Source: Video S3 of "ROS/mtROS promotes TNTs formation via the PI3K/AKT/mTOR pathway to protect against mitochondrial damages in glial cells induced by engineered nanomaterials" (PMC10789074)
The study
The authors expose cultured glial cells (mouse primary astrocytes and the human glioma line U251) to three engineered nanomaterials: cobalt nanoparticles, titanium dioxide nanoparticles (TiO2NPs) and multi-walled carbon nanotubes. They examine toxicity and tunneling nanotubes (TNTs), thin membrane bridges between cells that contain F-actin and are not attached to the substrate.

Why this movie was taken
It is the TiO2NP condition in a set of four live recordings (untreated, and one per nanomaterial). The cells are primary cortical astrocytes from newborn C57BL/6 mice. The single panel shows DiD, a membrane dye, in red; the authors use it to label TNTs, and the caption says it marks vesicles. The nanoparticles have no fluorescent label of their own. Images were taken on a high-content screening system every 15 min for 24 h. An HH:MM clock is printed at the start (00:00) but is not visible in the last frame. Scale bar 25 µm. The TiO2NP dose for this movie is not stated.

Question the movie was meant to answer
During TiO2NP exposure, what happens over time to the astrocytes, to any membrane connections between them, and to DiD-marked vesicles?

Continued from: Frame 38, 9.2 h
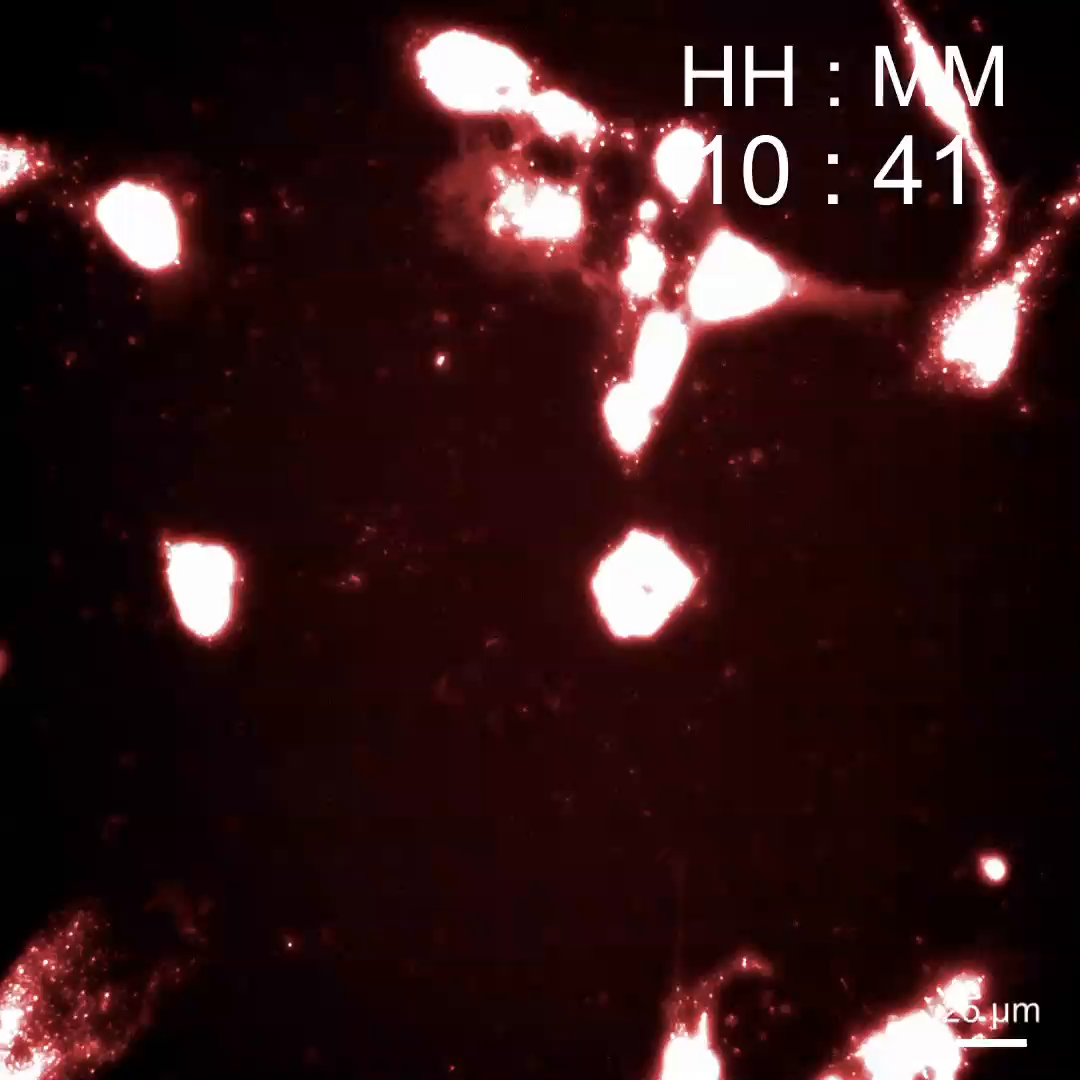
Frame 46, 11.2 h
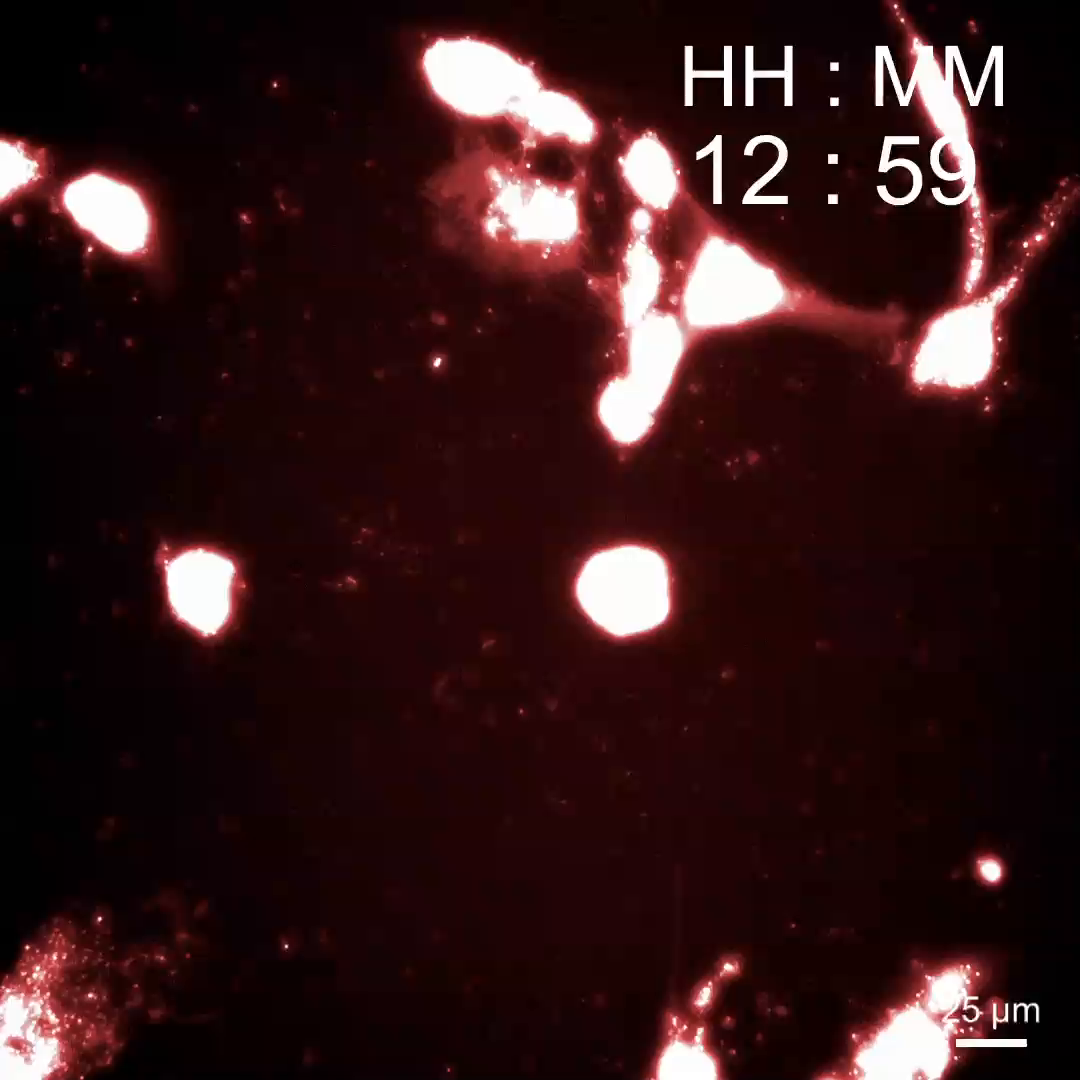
Several astrocytes are contracting and shifting position as well as moving vesicles. The solitary cell loses its corners by 11:33 and becomes a smooth, rounded body. This supports actomyosin contraction with loss of adhesion over dye redistribution alone, although DiD saturation could hide a thin remaining skirt. TiO2NP stress is a plausible cause, but the cell neither blebs nor fragments, so death is not shown.

The large astrocyte clears its outlying puncta mainly between 11:33 and 12:42 as its body moves about 10 µm toward the small cell. The small cell's extension barely lengthens, so the neighbour's movement narrows most of the gap. That extension persists as a broad process, again unlike a TNT, and no vesicle crosses. On its other side, the large astrocyte now meets the beaded tail of the elongated cell above, but fusion or transfer cannot be judged.

A faint sheet also bridges the small cell and its upper neighbour, probably lamella. The left-hand cell shifts toward the cell at the field's edge, while the lower cell's arched process straightens into a short, beaded stub.

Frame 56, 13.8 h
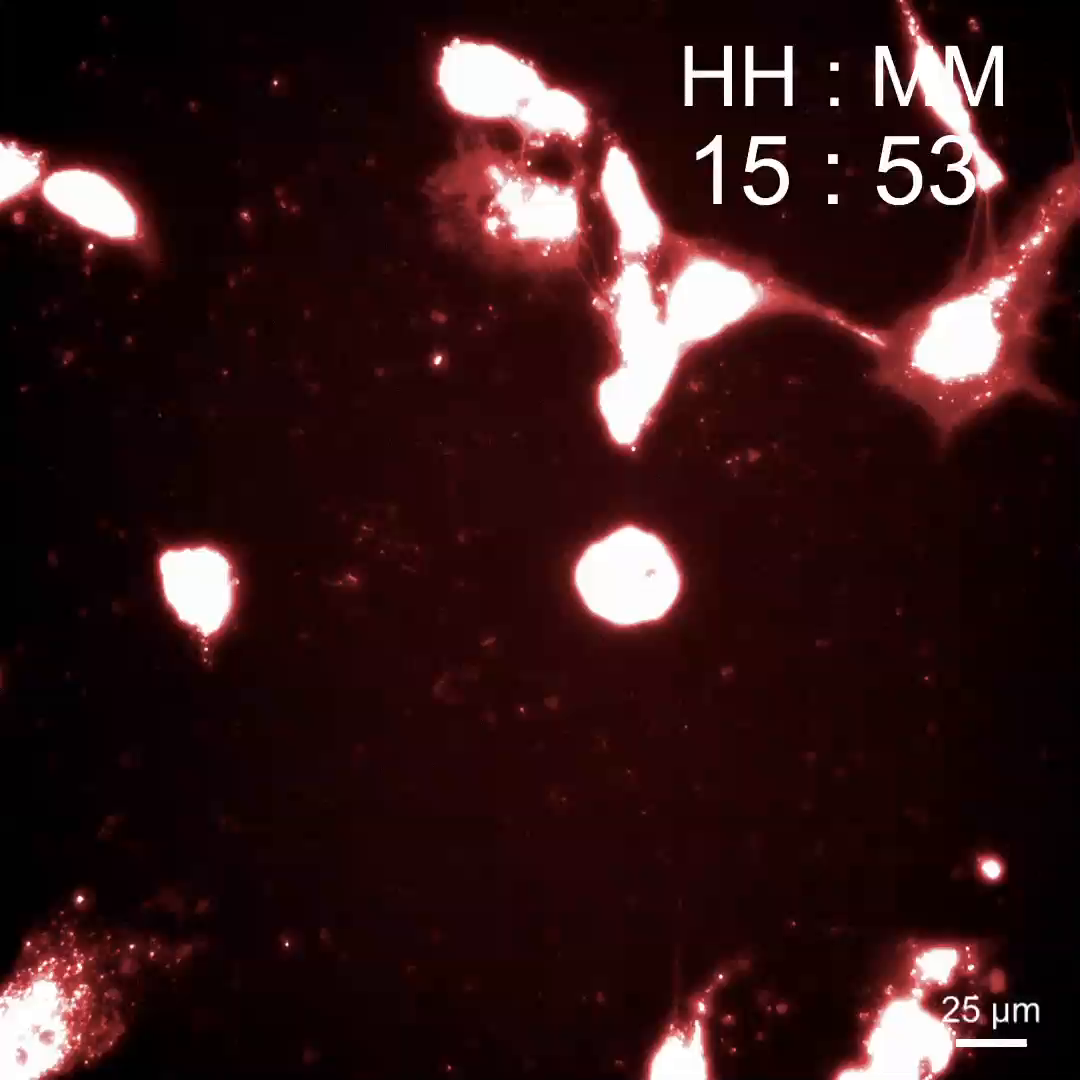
The large astrocyte now displays a broad lamella, arguing against irreversible collapse. Between 12:59 and 13:34 a pointed DiD-positive skirt appears around its body, then extends gradually with puncta scattered inside. Actin-driven respreading probably contributes, but the abrupt onset could also be dye reaching a pre-existing sheet, so the earlier "contraction" of this cell may have been overstated. The small cell's extension meets the skirt and narrows into a taut, punctate process. Its base still looks like a lamella; no punctum is seen crossing.

The elongated cell pulls its tail away from the large astrocyte, especially after 15:01, leaving fine strands about 30 µm long by 15:53. In other cells, TNTs can form when touching cells separate (PMC6997949), but substrate-attached retraction fibres look the same here.

The lower-left cell, slowest of all, now condenses its scattered vesicles: its dense mass roughly doubles over the interval. The pathway is therefore shared, but its timing differs between cells by many hours.

The solitary cell stays round and enlarges slightly, with a small dark gap from 15:35, possibly a vacuole. Its failure to respread suggests stress, but not a TiO2NP cause or death. The small cell meanwhile packs against the central group.

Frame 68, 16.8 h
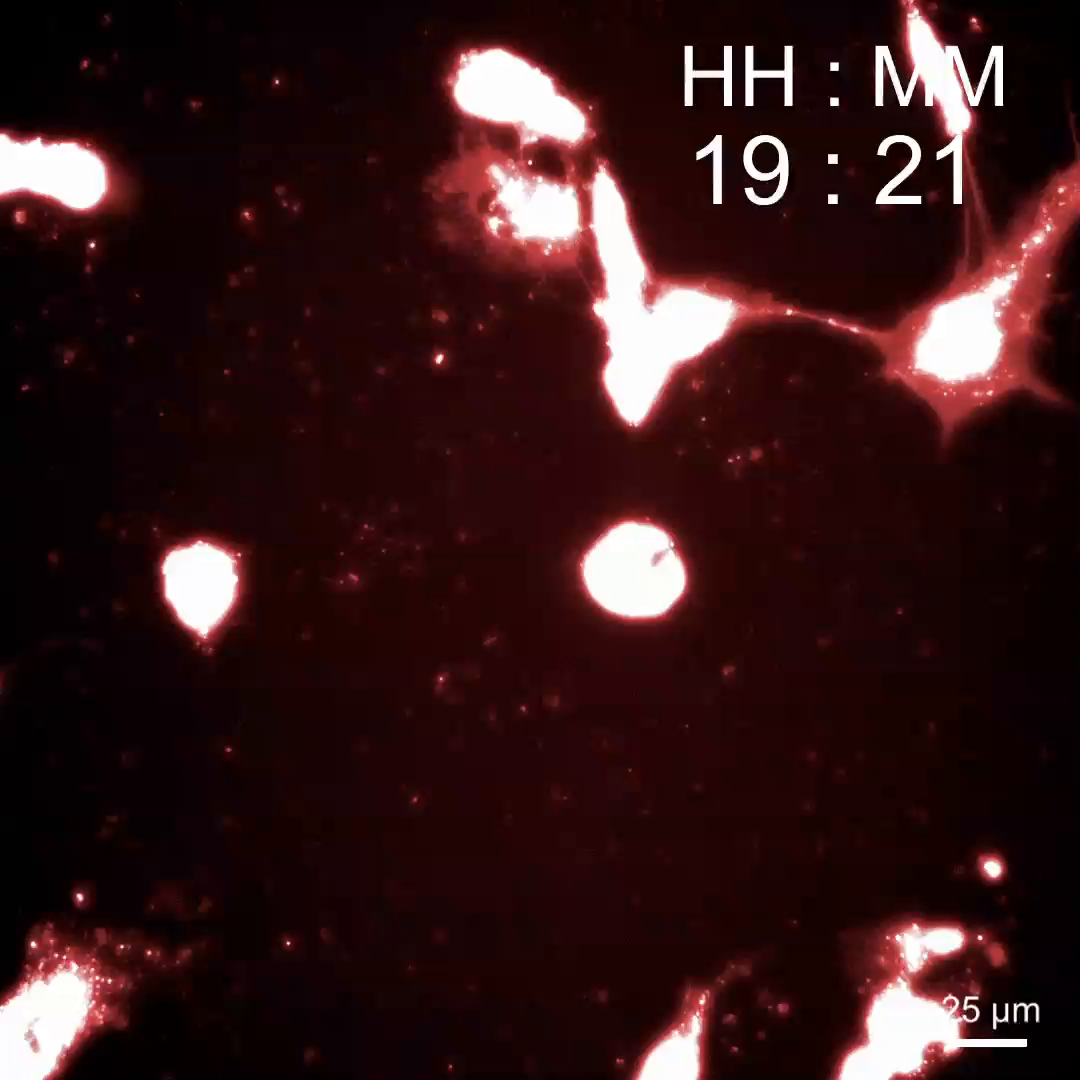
The astrocytes are drawing together into compact clusters while staying tethered across the gaps. The small cell pulls back into the central group by about 8 µm, the group's cells close their remaining gap, and the small cell's lamellar bridge to the large astrocyte gradually stretches into a thinner, beaded process. The tension is probably actomyosin-driven. This looks more TNT-like than before, but its origin as a broad lamella argues for a thinned process. Puncta space out along it; none can be followed across.

The elongated cell retreats further, and its fine strands lengthen from about 30 to nearly 50 µm without breaking, so both ends seem anchored. That fits either TNTs or retraction fibres. The left-hand cell joins its edge neighbour by 16:27; fusion cannot be judged. The lower-left cell becomes a solid, elongated mass and leaves stationary DiD puncta where its sheet had been, as if membrane stays behind on the substrate.

The solitary cell's dark gap widens and reaches its margin by 18:11, so a cleft or surface fold now seems likelier than the vacuole suggested earlier. The cell stays round without fragmenting. The large astrocyte keeps its concave, spread lamella, so any TiO2NP stress is not uniform.

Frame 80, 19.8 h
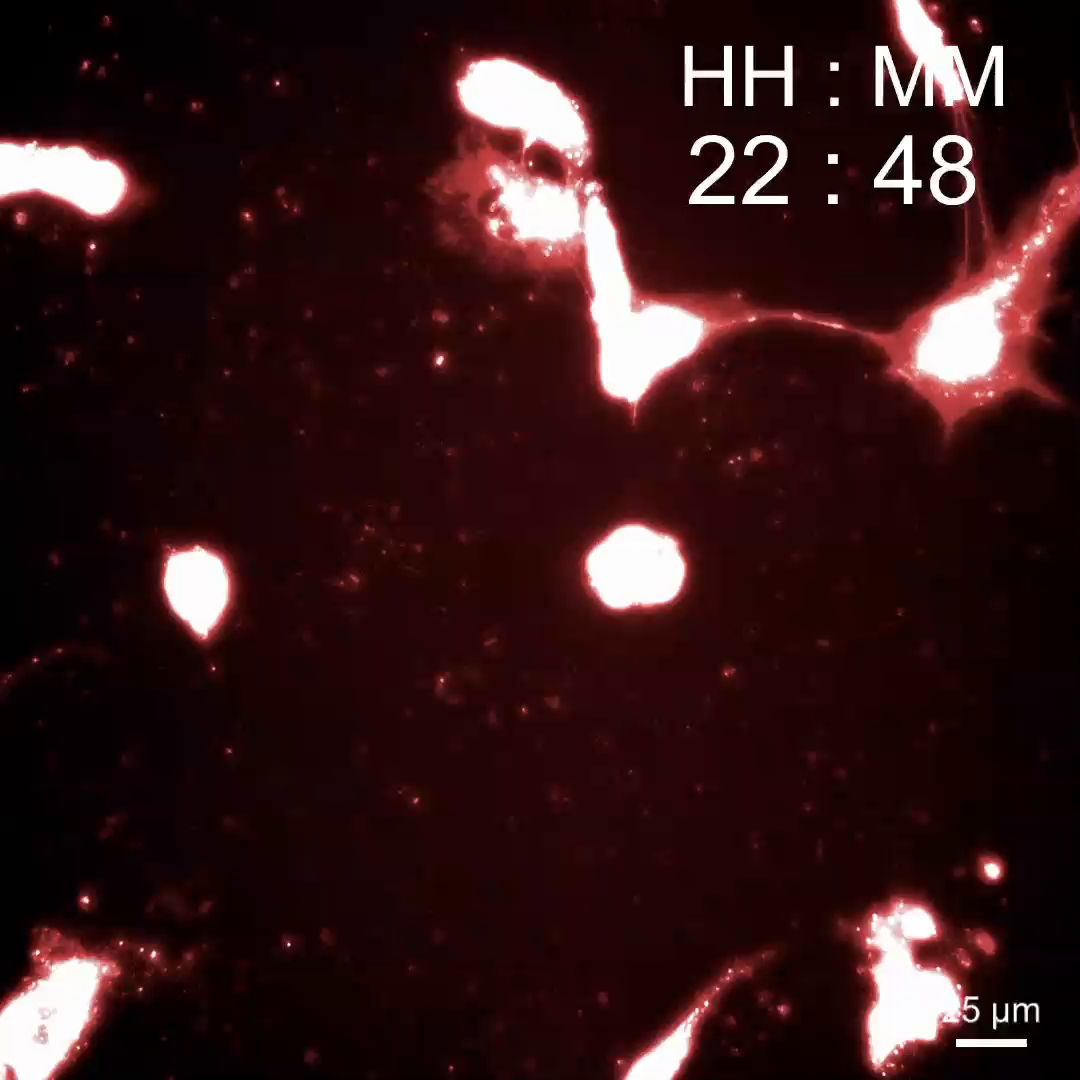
The astrocytes keep contracting while their connections hold. The small cell and its adjoining partner in the central group shorten slowly: the partner's upper tip slides down by about 10 µm, closing the narrow gap to the flank of the punctate neighbour, and the pair's lower tip leaves a short thread. This is consistent with actomyosin shortening and retraction fibres. The punctate neighbour itself does not move. The bridge to the large astrocyte stretches by roughly 10 µm and bows into an arch. A suspended TNT under tension should be nearly straight, so the arch and the lamella at its base favour a thinned process with side attachments. Its elongated DiD puncta cannot be followed across. The elongated cell's strands also survive further retreat.

The solitary cell's gap closes off from the margin by 21:22 and has almost vanished at 22:48 as its outline becomes lobed. A closing surface fold and an active cortex would explain this, though the enclosed spot could also be a vacuole. Blebbing is possible, but fragmentation is absent.

The lower cell's process becomes longer or better labelled, and the left-edge pair advances slightly. The bottom-right cluster gains rounded lobes, perhaps blebs or packed vesicles, which alone do not show TiO2NP toxicity.

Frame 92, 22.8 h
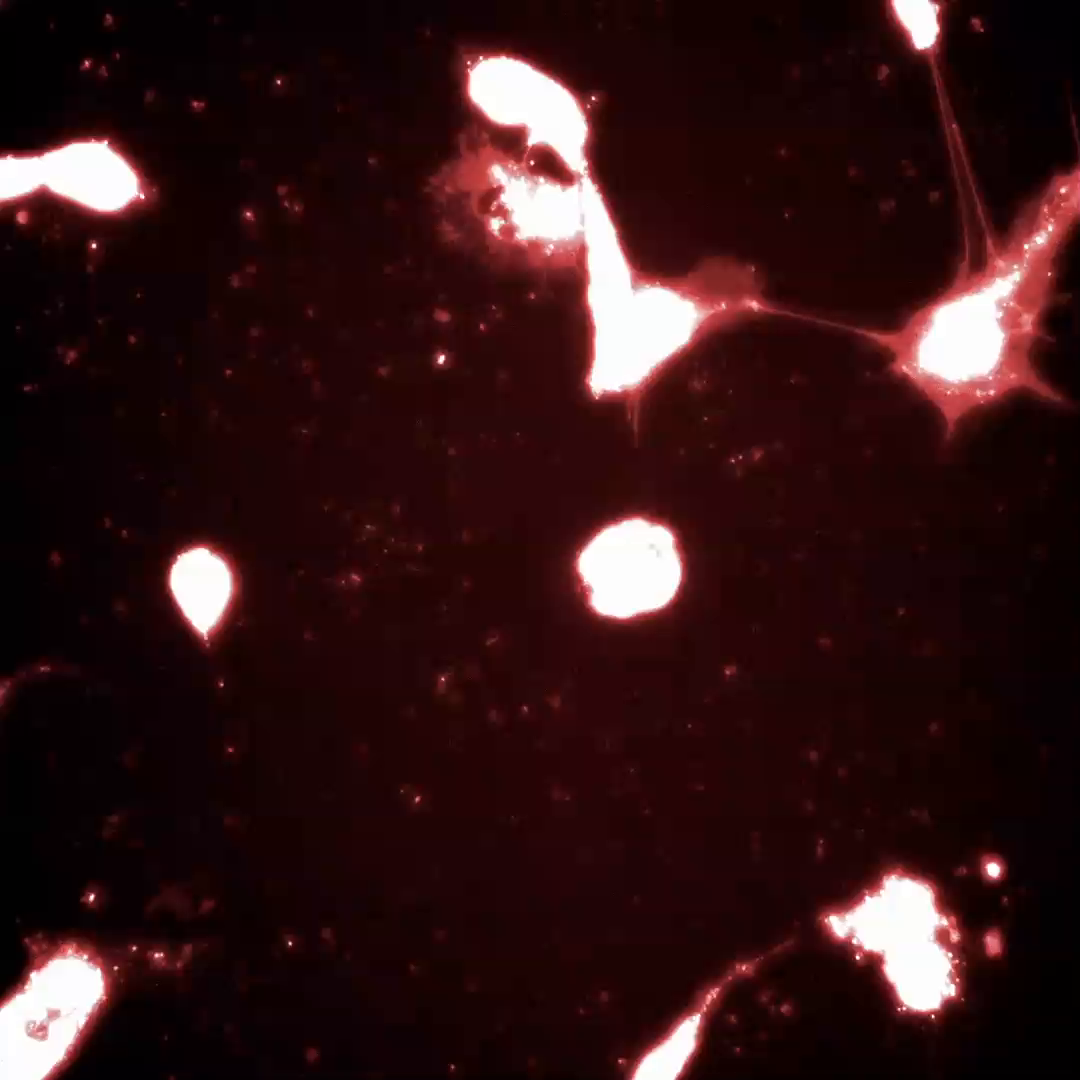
The small cell's bridge to the large astrocyte is now nearly straight. It loses its arch mostly around and just after 23:58, although the two cell bodies move apart by less than 2 µm, so release of side attachments or shortening of the bridge explains it better than a further pull. Its outer half thins to a faint thread while the remaining puncta sit near the small cell's end. This weakens my earlier argument against a TNT, but suspension and F-actin remain untested. The puncta may have moved back or been squeezed out; none is seen entering the large astrocyte.

A faint rounded sheet then grows from the bridge's base, probably a ruffle or lamella, though a bleb is possible. The partner's lower edge pulls back, leaving longer threads like retraction fibres, while the top pair's tapering lower end meets the partner's upper tip. The elongated cell retreats further, with its strands intact at roughly 75 µm.

The bottom-right cluster compacts, and its pointed side nears the lower cell's lengthening process; contact is unresolved. The solitary cell regains a rounder outline without fragmenting, and its dark spot returns enclosed within the body, so a vacuole or nuclear shadow is again as likely as a fold. Cells in the untreated recording also compact and trail beaded threads, so contraction alone is not evidence of TiO2NP injury.

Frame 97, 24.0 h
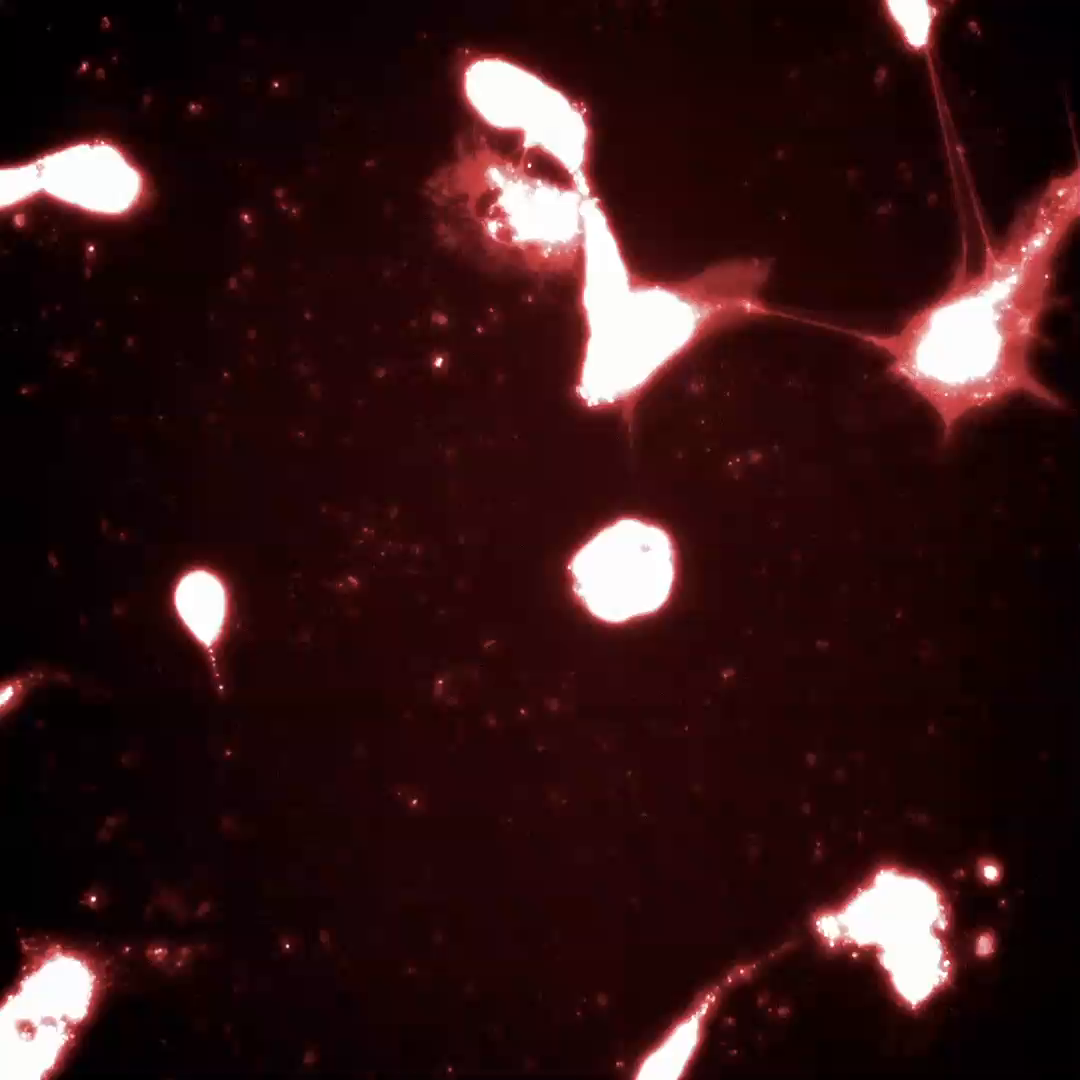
The astrocytes are still remodelling actively at the end of exposure, which argues against field-wide death. The teardrop cell left of the solitary cell narrows, and its body moves about 6 µm toward its pointed end. There a punctate process becomes visible early and then persists, ending at a punctum that was already present and now stays put. The body is probably pulling toward an anchored tip while dyed membrane enters a pre-existing thread, rather than growing a wholly new process. Below it, a cell at the field's edge draws its body in along a curved, beaded process.

The sheet at the bridge's base changes from rounded to angular and points toward the large astrocyte, so an actin-driven lamella or ruffle is now likelier than a bleb. The bridge and the elongated cell's long strands remain intact; no vesicle is seen crossing, and TNT identity stays unproven.

The bottom-right cluster's pointed side swells into a punctate lobe beside the lower cell's process, but contact is unresolved. The solitary cell stays rounded without fragmenting. Over the day, DiD accumulated inside cells and several contracted; both also happen in the untreated recording, so neither can be assigned to TiO2NPs.

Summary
Astrocytes spread on actin-rich lamellae and continually take up plasma membrane. DiD inserted in that membrane is carried inward, so it moved from cell surface to vesicles. At 00:00 it outlined broad cells with dark nuclei; by 02:36 lamellae had dimmed and puncta clustered around nuclei, probably as late endosomes and lysosomes. By 10:41 most cells were saturated, compact masses. The large astrocyte lagged by several hours, and the lower-left cell condensed only between about 13:00 and 19:00.

Shape then changed. The solitary cell went from about 95 µm to under 40 µm across by 10:41 and was round soon after, probably through actomyosin contraction and lost adhesion, although faded surface dye exaggerates the shrinkage. The large astrocyte showed a lamella again from about 13:00. Neighbours compacted into clusters, and as contacting cells separated (15:01 onward) they stayed joined by thin strands. By 19:21 the small cell's broad extension had become a beaded bridge. Strands and bridge persisted to the final frame, where the teardrop cell also had a punctate process. The printed clock advances 17 min per frame and ends at 24:15 before the movie does, so rates based on it are approximate.

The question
The movie answers it partly. DiD-marked vesicles clearly accumulate and cluster (00:00, 02:36, 10:41). Many astrocytes become compact or round; one, the punctate central neighbour, probably dies near 06:38, but several keep remodelling to the end, so widespread death is not supported. Connections form or thin out and persist (19:21, final frame): the small cell's bridge and the elongated cell's strands are TNT candidates, but without F-actin staining or depth they cannot be separated from retraction fibres or attached processes. No vesicle was seen crossing, and sampling every quarter of an hour could miss transfer. The untreated recording shows the same surface-to-vesicle shift, compaction and beaded processes, so none of these is specific to TiO2NPs. Untreated cells fill more slowly, but they also start dimmer, and each condition is a single field, so the rates cannot be compared.

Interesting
1. The elongated cell touched the large astrocyte, then retreated, and its paired strands lengthened from about 30 to 75 µm without breaking. TNTs are known to form by such dislodgement of touching cells (PMC6997949), so cell separation may create long-lived bridges here. The lengthening is clear; TNT identity is uncertain. Z-stacks with live F-actin and substrate-adhesion imaging would test suspension, and two-dye co-culture would test transfer.

2. DiD-bearing specks multiply between cells, from about 3 to 17 per 10,000 µm², whereas the untreated, cobalt and nanotube recordings stay below about 5. About half coincide with specks in the MitoTracker recording of this same field, so many are not purely DiD vesicles. Particle aggregates or debris that bind both dyes would fit; membrane left by retracting cells, as beside the lower-left cell, could add to them. The increase is fairly certain; its source is not. Reflectance imaging of particles, vesicle markers and a cell-free dye control would help.

3. The punctate central neighbour gains its wispy sheet in one step at 06:38, loses most of its MitoTracker signal at nearly the same time, and then stays fixed while adjacent cells move. Together these point to membrane failure and death of this one cell, with fair confidence; a TiO2NP cause is not shown. The rounded solitary cell keeps its MitoTracker signal, so rounding did not mean death. A viability dye and a caspase reporter, compared across many treated and untreated fields, would decide how often this happens.

